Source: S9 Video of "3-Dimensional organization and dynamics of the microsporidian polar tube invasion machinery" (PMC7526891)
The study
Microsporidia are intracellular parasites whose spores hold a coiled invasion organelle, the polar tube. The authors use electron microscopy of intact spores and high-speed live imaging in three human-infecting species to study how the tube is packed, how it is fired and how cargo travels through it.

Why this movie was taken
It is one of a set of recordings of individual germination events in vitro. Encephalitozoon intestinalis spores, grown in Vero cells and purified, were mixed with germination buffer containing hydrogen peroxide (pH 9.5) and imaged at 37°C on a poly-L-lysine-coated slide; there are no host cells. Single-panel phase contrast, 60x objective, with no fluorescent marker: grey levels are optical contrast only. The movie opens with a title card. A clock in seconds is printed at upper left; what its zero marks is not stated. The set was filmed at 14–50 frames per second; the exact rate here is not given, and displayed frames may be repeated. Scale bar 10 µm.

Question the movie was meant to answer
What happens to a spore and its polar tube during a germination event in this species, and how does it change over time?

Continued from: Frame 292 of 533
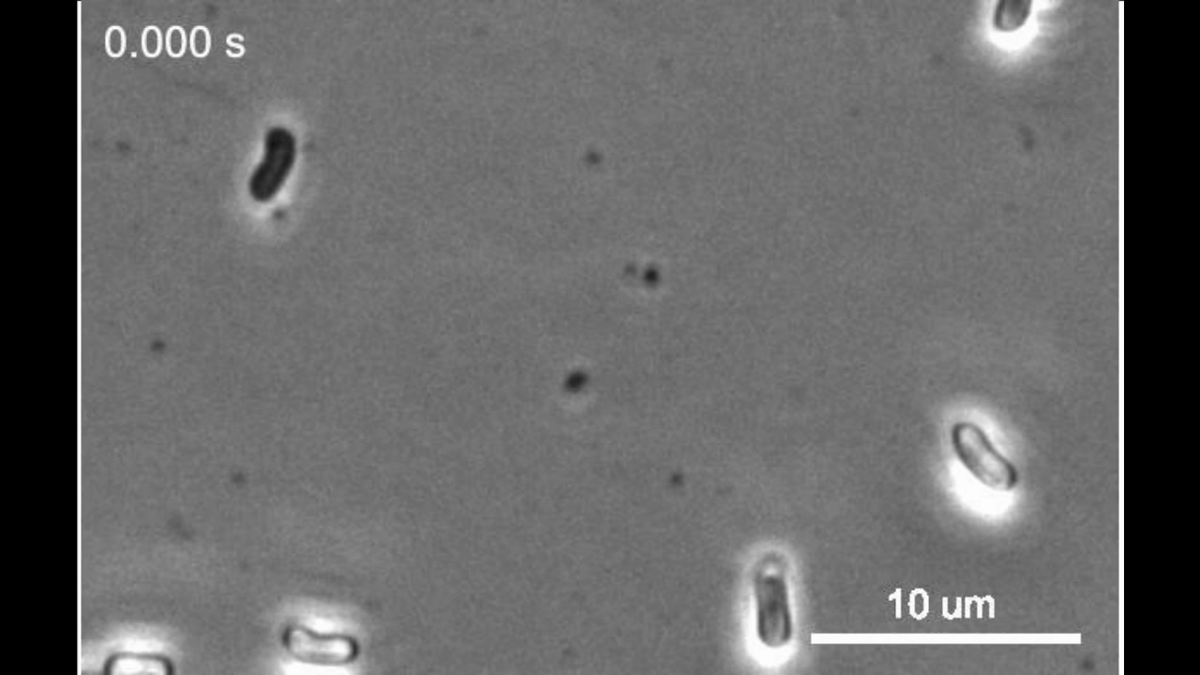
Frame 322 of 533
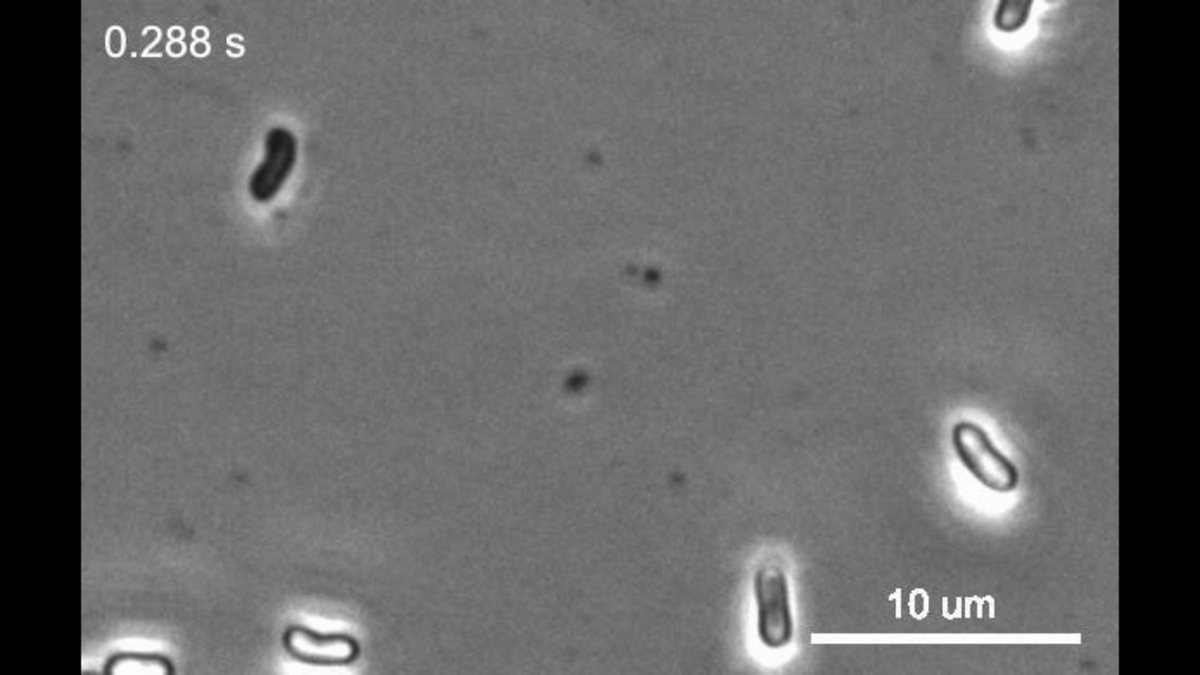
The spore that will fire stays sealed through 0.288 s, at least 0.4 s before its tube appears on this clock. It keeps its bright, refractile interior and its length of about 3.2 µm, with no bulge or gap at the apex and no filament outside. Its wall is therefore still holding, and no large loss of contents or entry of water has begun. The crisper outline and brighter interior are not swelling or hydration, because the other bright spores change in the same way at the same time, pointing to focus or video compression.

The replay thus confirms the quiet lead-in seen at real speed. Pressure may already be high or still building: a stiff chitin-rich wall could hide either, and a swelling of a few percent would be too small to resolve here. The spore with the pale end zone and the uniformly dark one are also unchanged, so nothing suggests that either is progressing toward discharge.

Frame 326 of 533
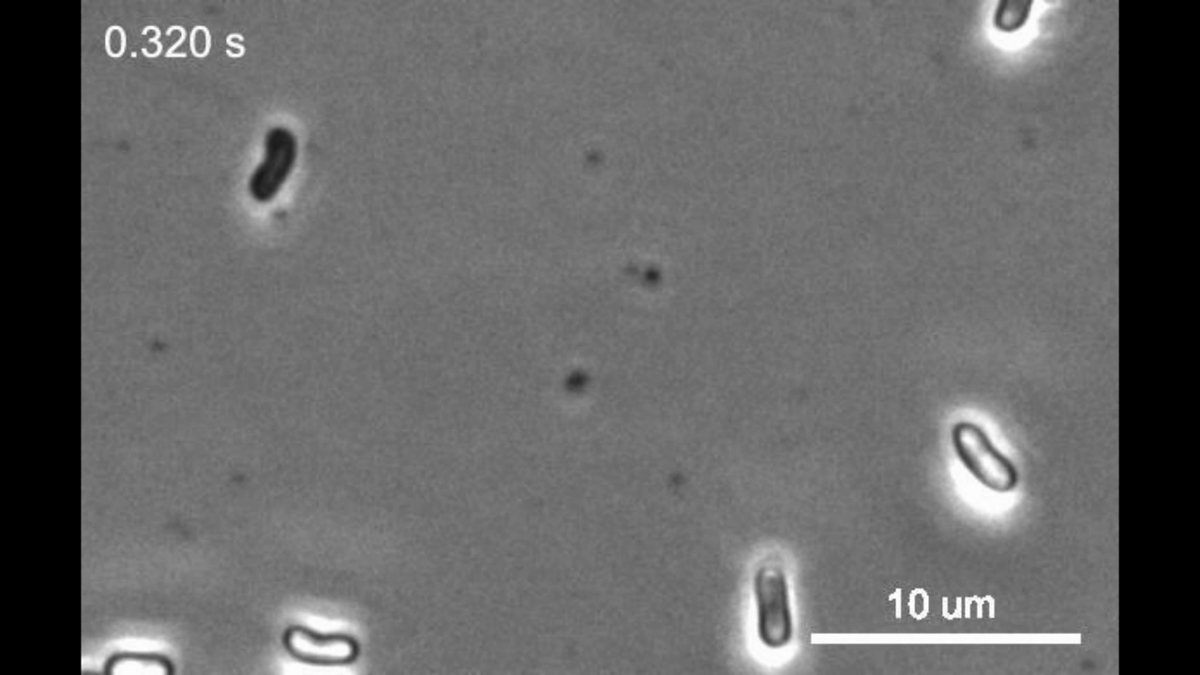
The spore that will fire is still sealed at 0.320 s, and no spore visibly changes over this single 32 ms step. It keeps its bright, refractile interior, continuous outline and length, with no filament at either pole, so there is no sign that its wall has opened or that its dense contents have begun to hydrate or escape.

The same 32 ms is long enough, once firing is under way, for the tube to advance about 10 µm. This contrast between a still spore and a very fast discharge fits a threshold-like release, probably of pressure held back by the wall, better than a slow extrusion that gradually speeds up over the lead-in. The images cannot show whether that pressure is already high or still rising. The dark spore and the one with the pale end zone also stay as they were.

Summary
An *Encephalitozoon intestinalis* spore stores a coiled polar tube under a stiff wall and fires it once as a conduit for its infectious sporoplasm. Here alkaline peroxide triggered one spore without a host. It stayed bright, refractile and sealed through 0.704 s, with no resolvable swelling. Its apex had opened by 0.736 s, about 6 µm of tube was out by 0.768 s, 28 µm by 0.832 s and 38 µm by 0.864 s, and the tip stopped near 40 µm, roughly twelve spore lengths, by 0.896 s. Discharge took less than 0.2 s, peaking above 300 µm/s, consistent with pressure-driven release of a preassembled organelle, although pressure was not measured. The spore lost most of its refractility during extension and a little more afterwards, while keeping its shape. A denser stretch, probably cargo, then travelled down the finished tube and stopped about 25 µm from the spore by 0.992 s. Through 2.048 s the tube only drifted and relaxed. It stayed dark along its length, with no sporoplasm at its tip. The quarter-speed pass replays the same event through 2.048 s and adds no later time.

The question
The movie answers much of it. It shows one spore passing from sealed and refractile (frame 162, 0.704 s) through apex opening (frame 163, 0.736 s) to dark with a long tube fired (frame 167, 0.896 s), then persisting without visible delivery (frame 201). In the complete germination of this species from the same set, a droplet forms at the tip within about 0.1 s of full extension and the tube fades as it empties. Neither happens here. This fits the title's "incomplete" and favours cargo stalled inside a fired tube over a very short, stalled tube. It does not show why transport stopped: the tube could be blocked, driving pressure lost, or some tube or cargo left in the spore. Without a label the dense stretch is not proven to be sporoplasm, and delivery after 2.048 s is not excluded. The fastest extension is sparsely sampled, and one spore cannot establish what is typical.

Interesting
First, the dense stretch moved about 13 µm down the tube after the tip had stopped, then halted about 60% of the way along. Tube firing and cargo movement therefore look like separable steps, and this spore may have failed at the second. The movement is fairly secure, its identity uncertain. Film incomplete and complete events with a nuclear dye and ask whether the nucleus sits at the stalled stretch.

Second, the tube already laid on the slide kept its bends while the tip advanced, although the first few microns near the spore swung sideways. This suggests eversion, with new tube added at the tip, though adhesion could also hold the bends. Moderately confident. Mark the emerging tube with beads and film at over 500 frames per second: under eversion, marks should stay put.

Third, bright neighbours did not fire in the same buffer, while one uniformly dark spore appears to have a faint old tube beside it and so probably fired earlier. Spores may differ in maturity or wall permeability. The variation is clear, its meaning speculative. Track many spores from buffer addition with a water-permeability probe, then examine the same spores by electron microscopy.

